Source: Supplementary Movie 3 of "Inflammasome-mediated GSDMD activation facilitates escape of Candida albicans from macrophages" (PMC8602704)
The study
The authors infect mice and cultured macrophages with the fungus Candida albicans. They test the roles of host gasdermin D (GSDMD, a protein that forms pores in the plasma membrane when cleaved) and of fungal factors, including candidalysin, a pore-forming toxin made by hyphae.

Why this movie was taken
It compares two macrophage genotypes, each with two fungal strains. Mouse bone marrow-derived macrophages, wild-type (left box) or Gsdmd-/- (right box), were incubated with serum-opsonised C. albicans at 10 fungal cells per macrophage. In each box, the left column is wild-type C. albicans and the right column is ece1Δ/Δ, which lacks candidalysin. Top row: brightfield merged with propidium iodide (PI). Bottom row: PI alone. PI (red) is a dye that intact membranes exclude; it marks cells that have lost membrane integrity. Images were taken every 5 min for 12 h with a 20x lens. No clock or scale bar is visible in the first and last frames.

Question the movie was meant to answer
Do the behaviour of the fungus and the macrophages, and PI staining over time, depend on candidalysin, on macrophage GSDMD, or on both?

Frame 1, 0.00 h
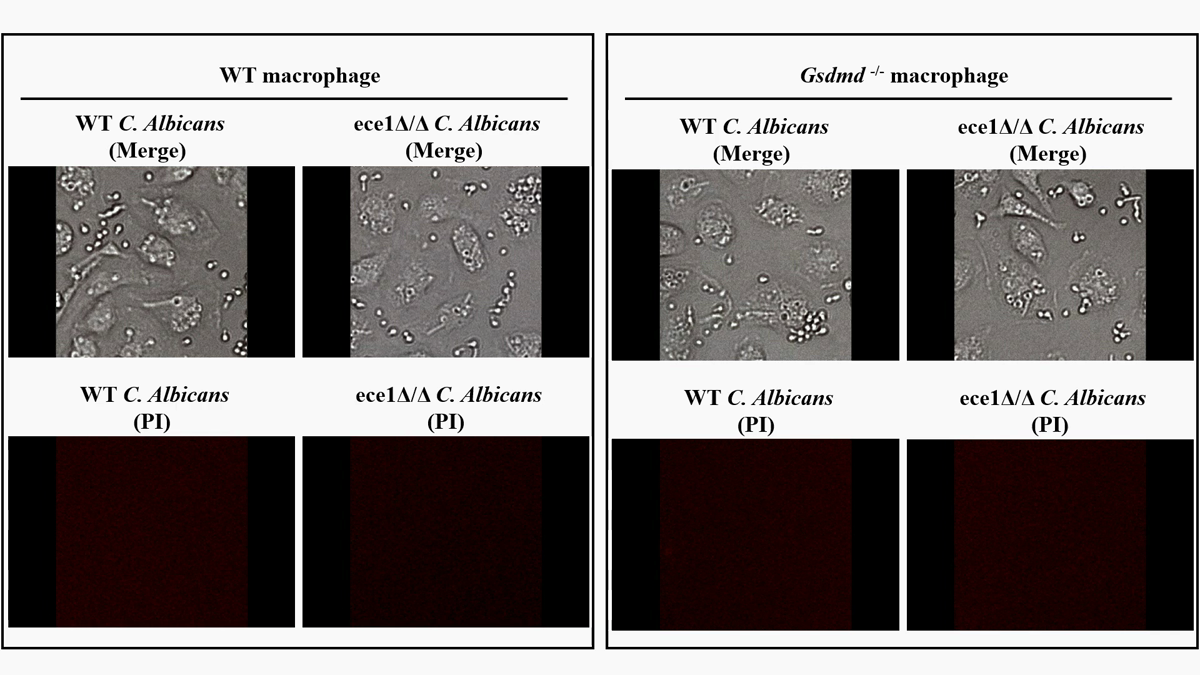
Macrophages and *C. albicans* are early in their encounter, and every macrophage still has an intact plasma membrane: no nucleus holds PI in any of the four conditions, only faint, even background. The macrophages are spread and adherent, some with long processes, and their cytoplasm is granular. The fungus is mostly yeast, as round or budding cells lying free, in clusters, or against and apparently inside macrophages, though brightfield cannot firmly separate engulfed from attached yeast. The hyphal switch has already begun in some cells: in both *ece1*Δ/Δ fields loose yeast carry germ tubes and straight rods lie in or on macrophages. Serum opsonins would favour rapid uptake through complement and Fc receptors.

From other work, engulfed yeast switch to hyphae, which stretch the phagosome and macrophage and express *ECE1*, the source of candidalysin. Hyphae can also trigger inflammasomes, whose caspases cleave GSDMD; its N-terminal fragments then form plasma membrane pores that admit PI and can lead to lysis. Candidalysin can itself damage membranes and activate NLRP3, so the two pore formers could act in series or separately (PMC6189146).

The four pairings test this by removing either or both. All start PI-negative, so later differences in PI timing can be compared, although germination is not perfectly matched and each field holds few macrophages and unequal local numbers of yeast.

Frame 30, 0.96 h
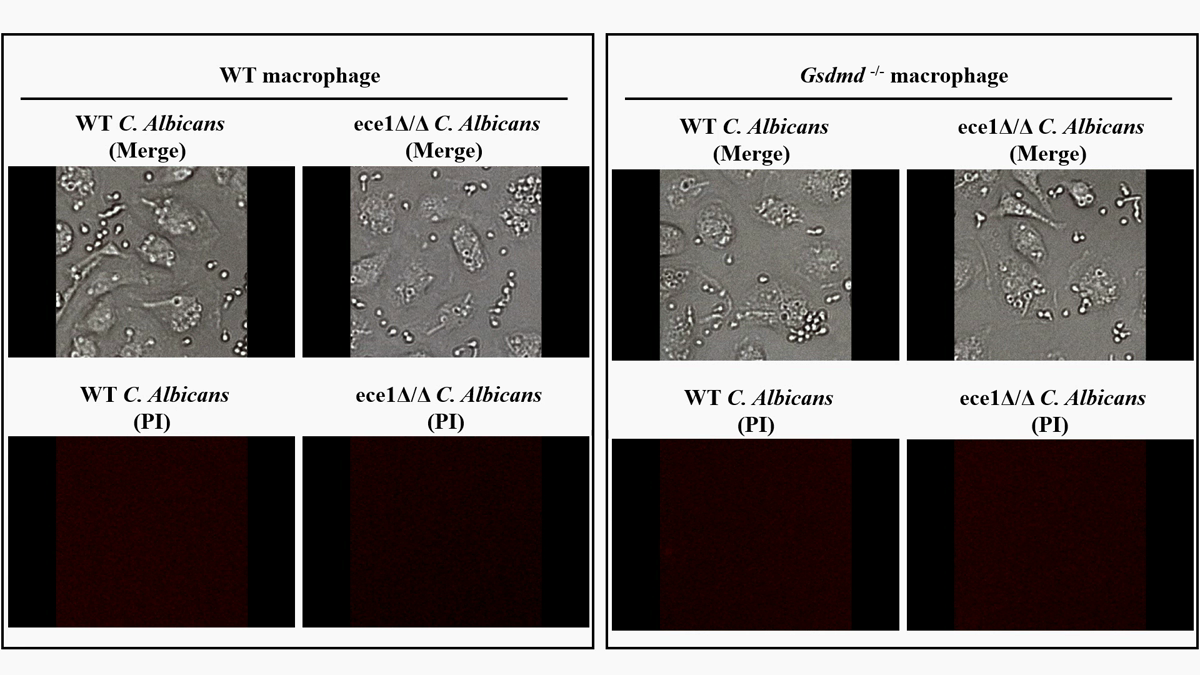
Nothing visibly changes in any of the four pairings: every macrophage keeps its outline, processes and granular cytoplasm, the yeast stay in the same clusters, the few existing germ tubes do not lengthen, and no nucleus has taken up PI.

This stillness is hard to explain biologically. In other work, live macrophages ruffle, crawl and pull in opsonised yeast within minutes, and serum-exposed *C. albicans* at 37 °C keeps extending its germ tubes. Here even loose yeast and fine macrophage processes stay exactly in place, so the movie is almost certainly holding its opening image, and the frame-derived times do not follow the infection here. Chilled or stalled cells are much less likely, since all four fields would have to stop together.

The interval therefore cannot show slow uptake, delayed germination or resistance to lysis, and says nothing yet about candidalysin or GSDMD. The PI-negative baseline still stands.

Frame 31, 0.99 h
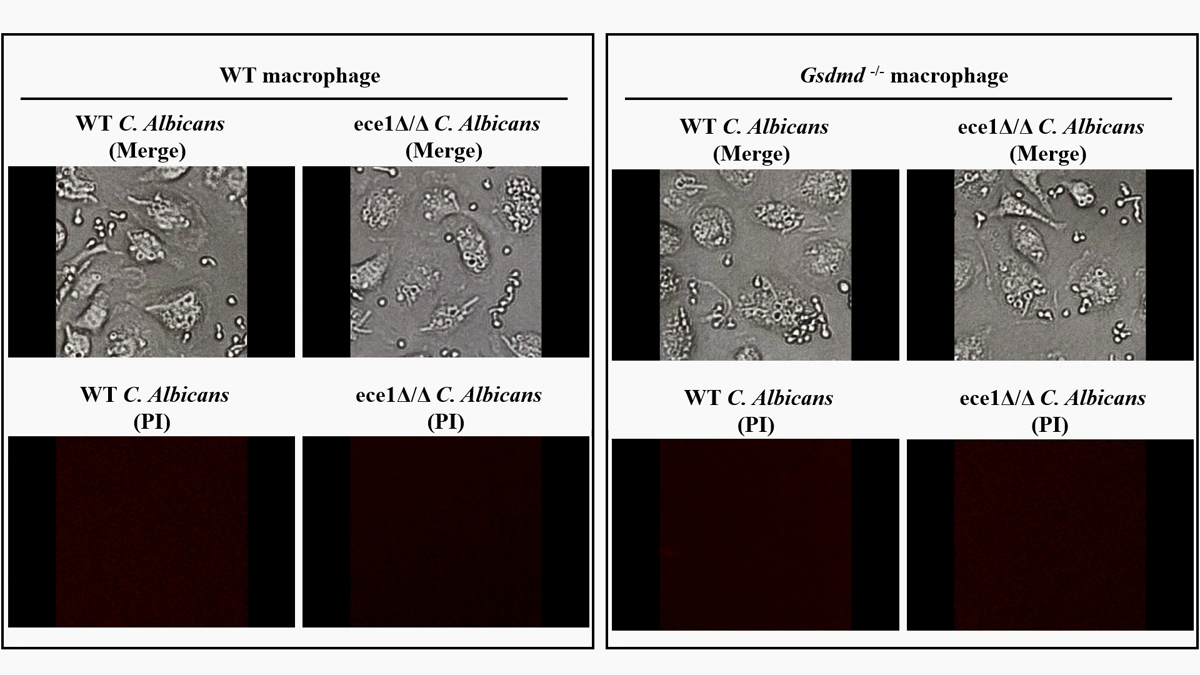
The fungus is now lengthening as hyphae while macrophages take it up, and all four pairings still exclude PI. Many loose wild-type yeast carry a short germ tube, giving keyhole or comma shapes, and *ece1*Δ/Δ cells with wild-type macrophages have extended theirs too. The mutant can therefore filament, as expected if Ece1 supplies the toxin rather than drives polarised growth. Macrophages have shifted and changed outline, and several hold more distinct round or short rod-like bodies, probably engulfed fungus. In the *Gsdmd*-/- field with wild-type fungus, one macrophage has spread against the yeast cluster beside it, so GSDMD loss does not visibly prevent contact. The *Gsdmd*-/- field with *ece1*Δ/Δ has hardly changed yet.

So much change in one step confirms that the opening image was held or that images are missing, and this labelled interval cannot give a germination rate. Early uptake and germination evidently leave macrophage membranes sealed to PI, whether or not candidalysin or GSDMD is available. Either pore former, if it acts, probably needs longer hyphae or later signalling.

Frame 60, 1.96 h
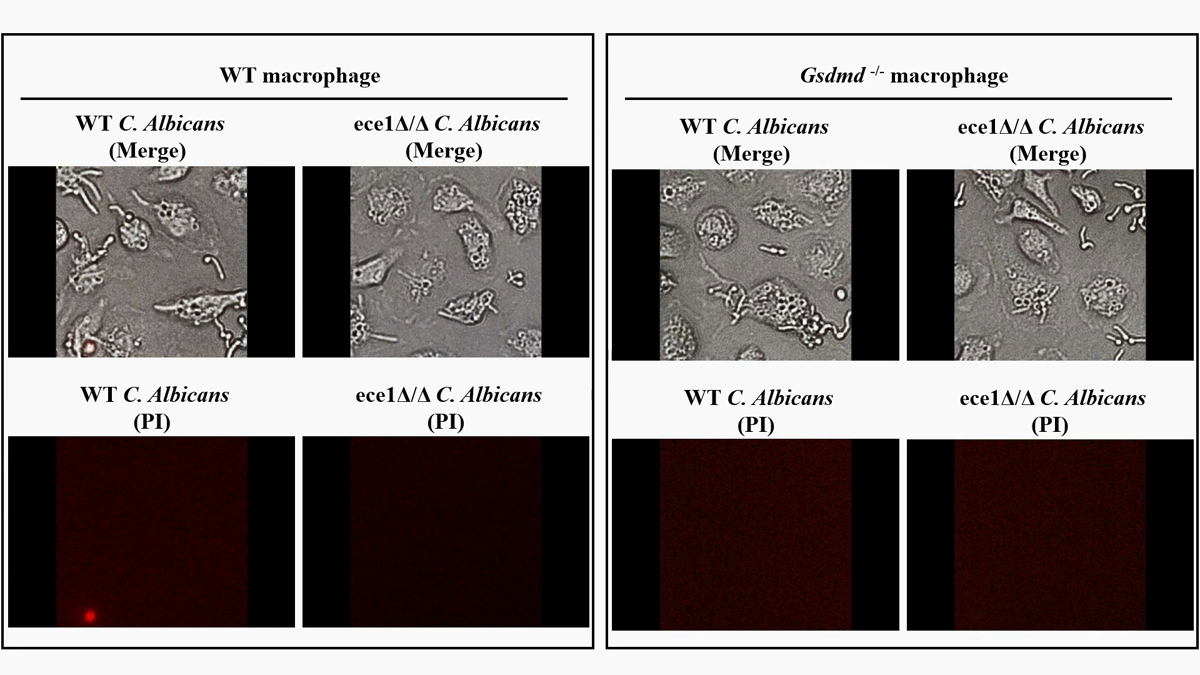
Hyphal growth is now loading the macrophages, and the first loss of membrane integrity appears where both pore formers are available. About midway through the interval (near 1.4 h), a wild-type macrophage at the field edge, carrying wild-type yeast and short germ tubes, contracts abruptly and gains a compact PI signal in its rounded body, larger than any yeast and so probably its nucleus. The signal then brightens and stays, as expected when dye crosses a leaky membrane and binds nucleic acid. The merge shows it about 0.3 h before the PI panel, which runs late for this field. GSDMD pores, candidalysin or mechanical damage could each have opened it. One event cannot rank the genotypes.

Germ tubes have lengthened into filaments in all four pairings, including *ece1*Δ/Δ, so lack of candidalysin does not visibly stop elongation. Most macrophages still exclude PI despite carrying or touching fungus. The *Gsdmd*-/- macrophage on the yeast cluster is now fringed by filaments yet remains PI-negative, so fungal load and early hyphal contact alone are not enough for immediate permeabilisation.

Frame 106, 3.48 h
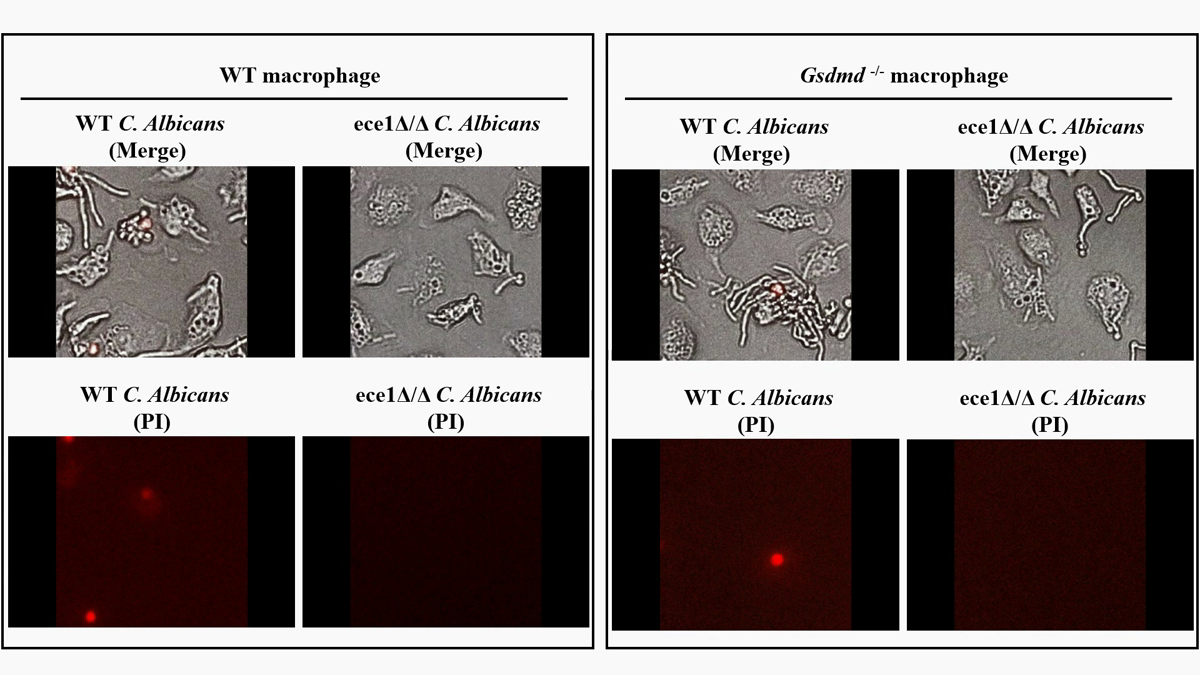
Macrophages are now losing membrane integrity without GSDMD. The *Gsdmd*-/- macrophage on the wild-type fungal cluster collapses early in the interval (near 2.1 h): its spread body gives way to a tangle of hyphae as a faint PI haze appears, and PI fills one bright nucleus-sized spot within about 10 min and stays there. A second *Gsdmd*-/- macrophage, cut off by the field edge, swells into a smooth, thin-walled balloon around its hyphae, fills with PI haze and deflates within about half an hour. GSDMD is therefore needed neither for death nor for ballooning here; candidalysin, stretching by hyphae or another lytic route could have opened the membranes.

Wild-type macrophages with wild-type fungus follow later: at the field edge a pale balloon and then a PI-positive nucleus appear beside long hyphae, and a rounded, fungus-filled cell shrinks and takes up PI near the end, still partly hazy.

Both *ece1*Δ/Δ fields stay PI-negative although macrophages carry filaments and keep moving. This favours a candidalysin contribution, but the mutant fields hold fewer, less crowded hyphae around each macrophage, so fungal burden could also explain the difference.

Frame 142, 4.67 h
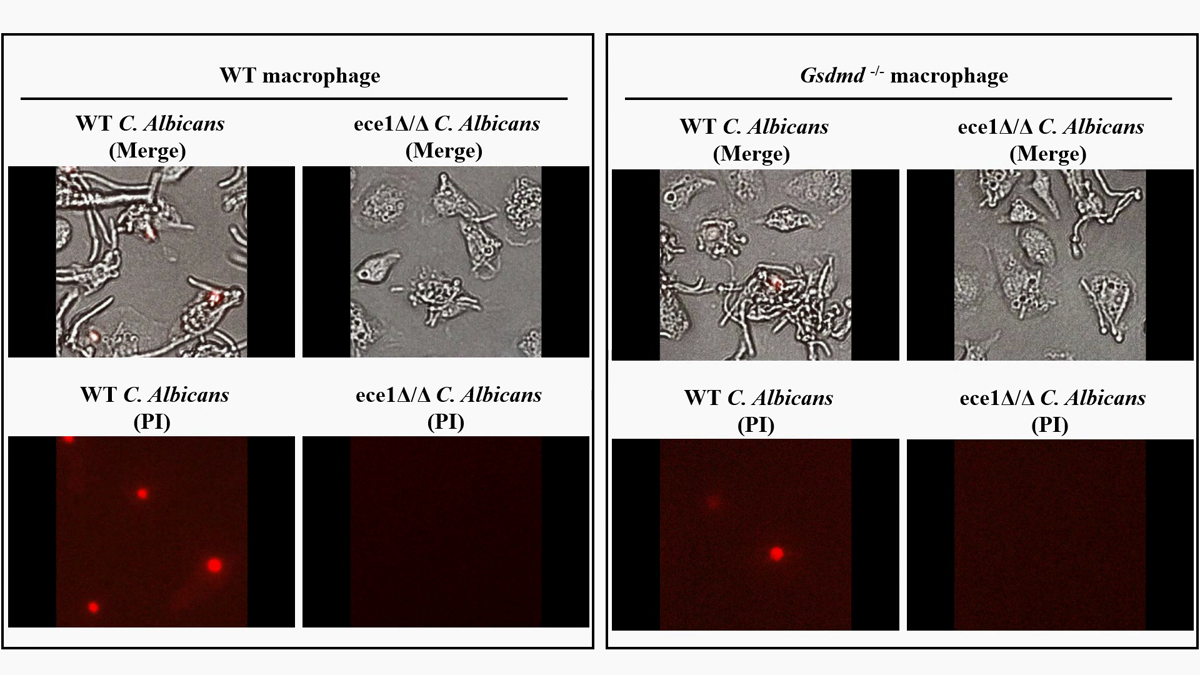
Wild-type *C. albicans* is killing macrophages one by one, with or without GSDMD. In the wild-type field, the rounded cell's PI haze condenses into a nuclear spot, and that shrunken cell becomes crowded by hyphae while its nucleus stays visible. A second macrophage, already stretched by hyphae, buckles and then fills with PI, first as diffuse haze and then as a bright nucleus. Haze before nuclear signal probably means dye binds cytoplasmic RNA first, then nuclear DNA.

In the *Gsdmd*-/- field, another macrophage collapses around its fungal load as germ tubes come to project from it. Its long process thins to a strand that stays attached, and faint PI haze follows about 0.4 h later. This further case supports a GSDMD-independent route, but cannot show whether GSDMD speeds death.

Both *ece1*Δ/Δ fields remain PI-negative. Two neighbouring wild-type macrophages there draw together and filaments now project from the joint mass, and one *Gsdmd*-/- macrophage is drawn taut around angled filaments, yet all stay sealed. Stretching, and probably even hyphal exit, is therefore not sufficient for a PI-sized breach. That favours candidalysin, although mutant hyphae still look sparser.

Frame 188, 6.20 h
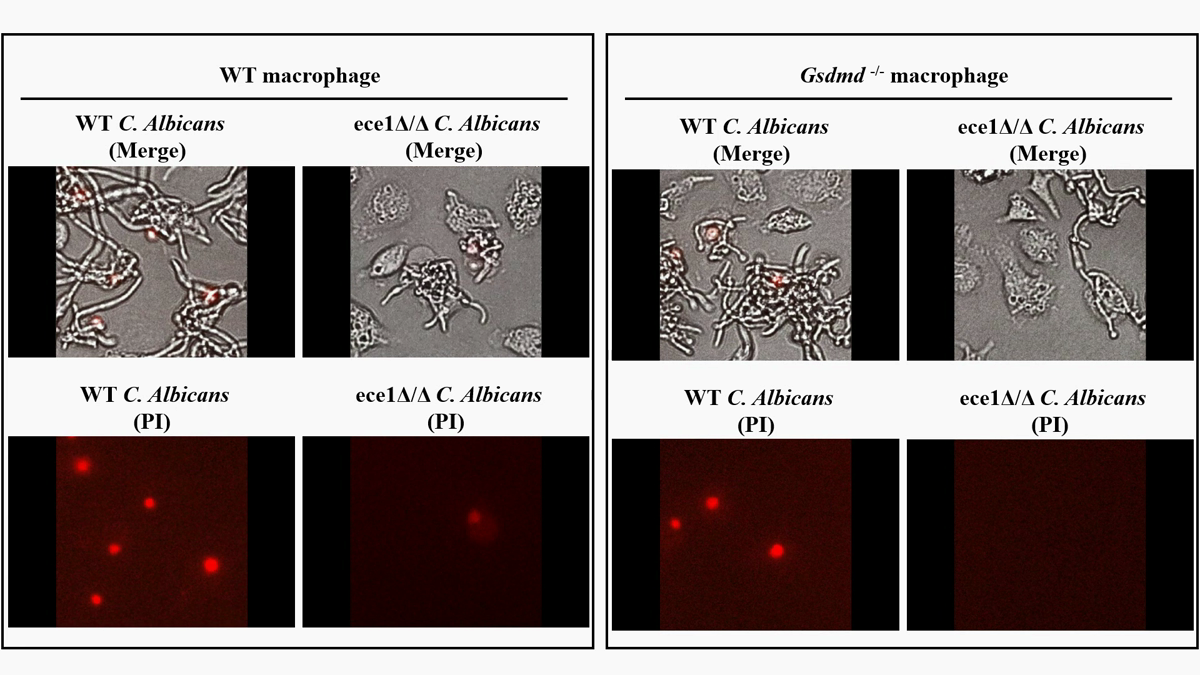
Macrophages can now be breached without candidalysin. In the wild-type macrophages with *ece1*Δ/Δ fungus, the first PI appears only near the end of the interval (about 6.1 h), as diffuse haze with a brighter nuclear spot in a filament-loaded cell that has abruptly contracted. GSDMD pores could explain this, as could hyphal stretching. Its neighbour, pierced by long filaments, puts out a pale, smooth balloon that remains PI-negative, perhaps an early swelling of a failing membrane. Candidalysin thus looks more like an accelerator than a requirement.

Wild-type fungus keeps killing both genotypes. Two more wild-type macrophages take up PI, one passing from haze to a compact spot within about a quarter-hour. Among *Gsdmd*-/- cells, the earlier haze takes about 1.3 h to become a bright nuclear spot, and another cell turns positive at the field edge. A further *Gsdmd*-/- macrophage fills with hyphae and is replaced by them without visible PI, so PI misses some losses.

Only the *Gsdmd*-/- field with *ece1*Δ/Δ stays PI-negative, although a fungus-packed macrophage there contracts into a dense clump at the field edge. This fits two partly independent lytic routes, but so few cells cannot establish it.

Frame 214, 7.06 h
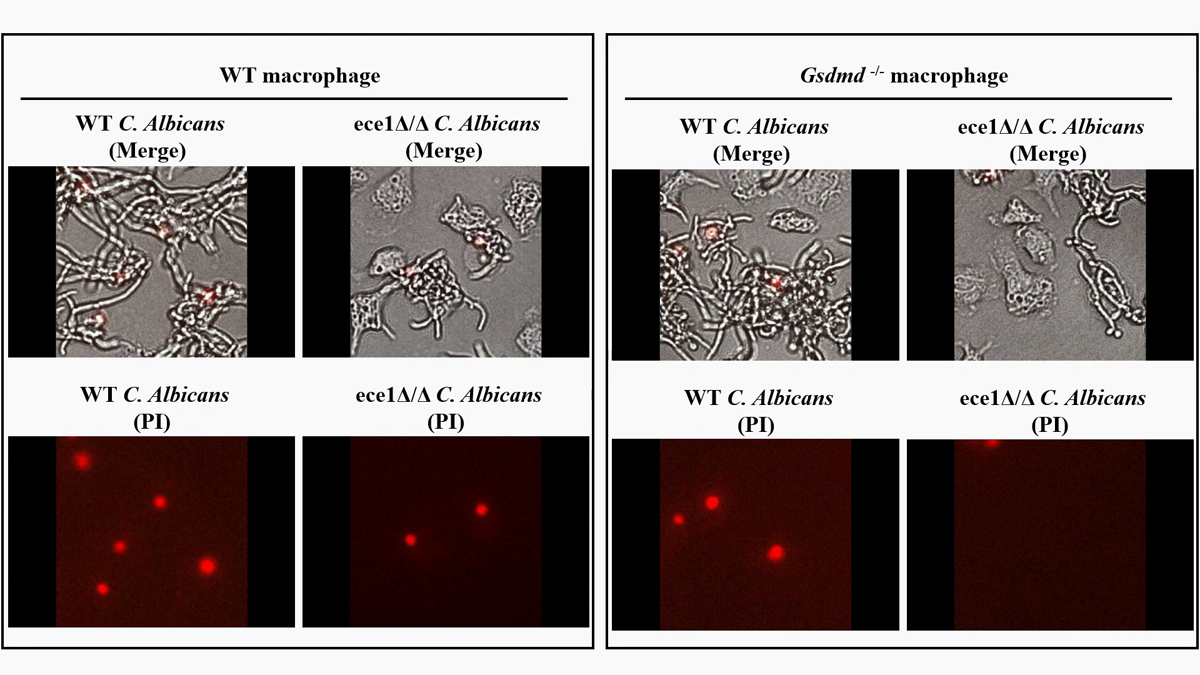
Ballooning in one cell now proves to come just before membrane failure. In the wild-type macrophages with *ece1*Δ/Δ fungus, the pale balloon on the filament-pierced cell fills with faint PI haze while a nuclear spot appears early in the interval, one imaging step or so after the balloon formed. The spot soon brightens, and the balloon fades later. The neighbour that was hazy before has also condensed to a nuclear spot. Such swelling resembles pyroptotic lysis in other work, but a *Gsdmd*-/- macrophage made a similar balloon earlier, so the shape cannot be read as GSDMD activity; hyphal piercing or another lytic route remains possible.

PI also appears in the *Gsdmd*-/- field with *ece1*Δ/Δ fungus (about 6.6 h), faint and then brighter, in the fungus-packed macrophage that had contracted at the field edge. Losing both pore formers therefore delays breach here rather than preventing it. The macrophages fully in view there stay sealed, including one enclosed by a basket of hyphae.

With wild-type fungus, no new PI-positive cell is clear in either genotype. One pierced wild-type macrophage is replaced by emerging hyphae without a PI-positive nucleus of its own.

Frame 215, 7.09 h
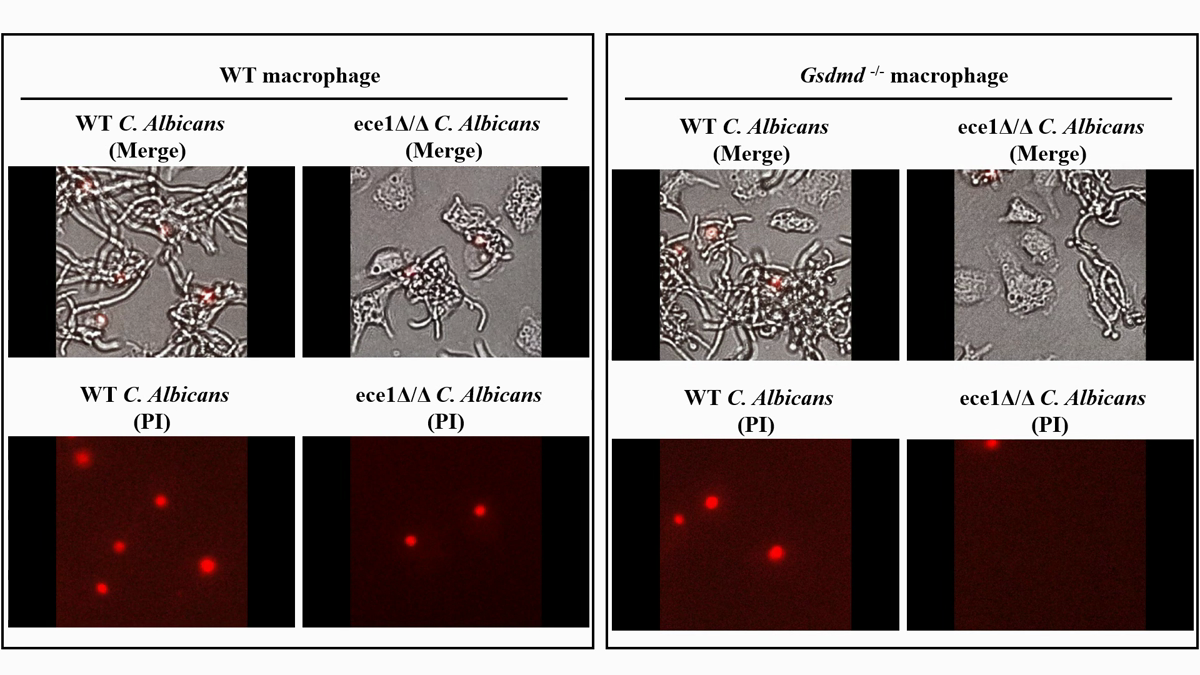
The macrophages that still exclude PI are also the ones still moving. In the *Gsdmd*-/- field with *ece1*Δ/Δ fungus, the two central cells redraw their outlines, the upper one rounding and the lower one pulling in around its vacuole-like bodies, while a neighbour spreads further into view. The macrophage around the hyphal basket stays sealed, with a thin veil of membrane now clearer beside the filaments. This remodelling needs working actin and energy, so PI exclusion here probably reflects living cells rather than inert ones with intact membranes. PI-negative wild-type macrophages with *ece1*Δ/Δ fungus also change shape.

No new breach occurs in any pairing. Nuclei already holding PI keep it at similar brightness, including the edge signal in the double-deficient pairing, as expected if dye binding has nearly saturated. Hyphae barely lengthen, consistent with one imaging step, probably about 5 min despite the shorter labelled gap. This step therefore neither strengthens nor weakens the genotype comparison.

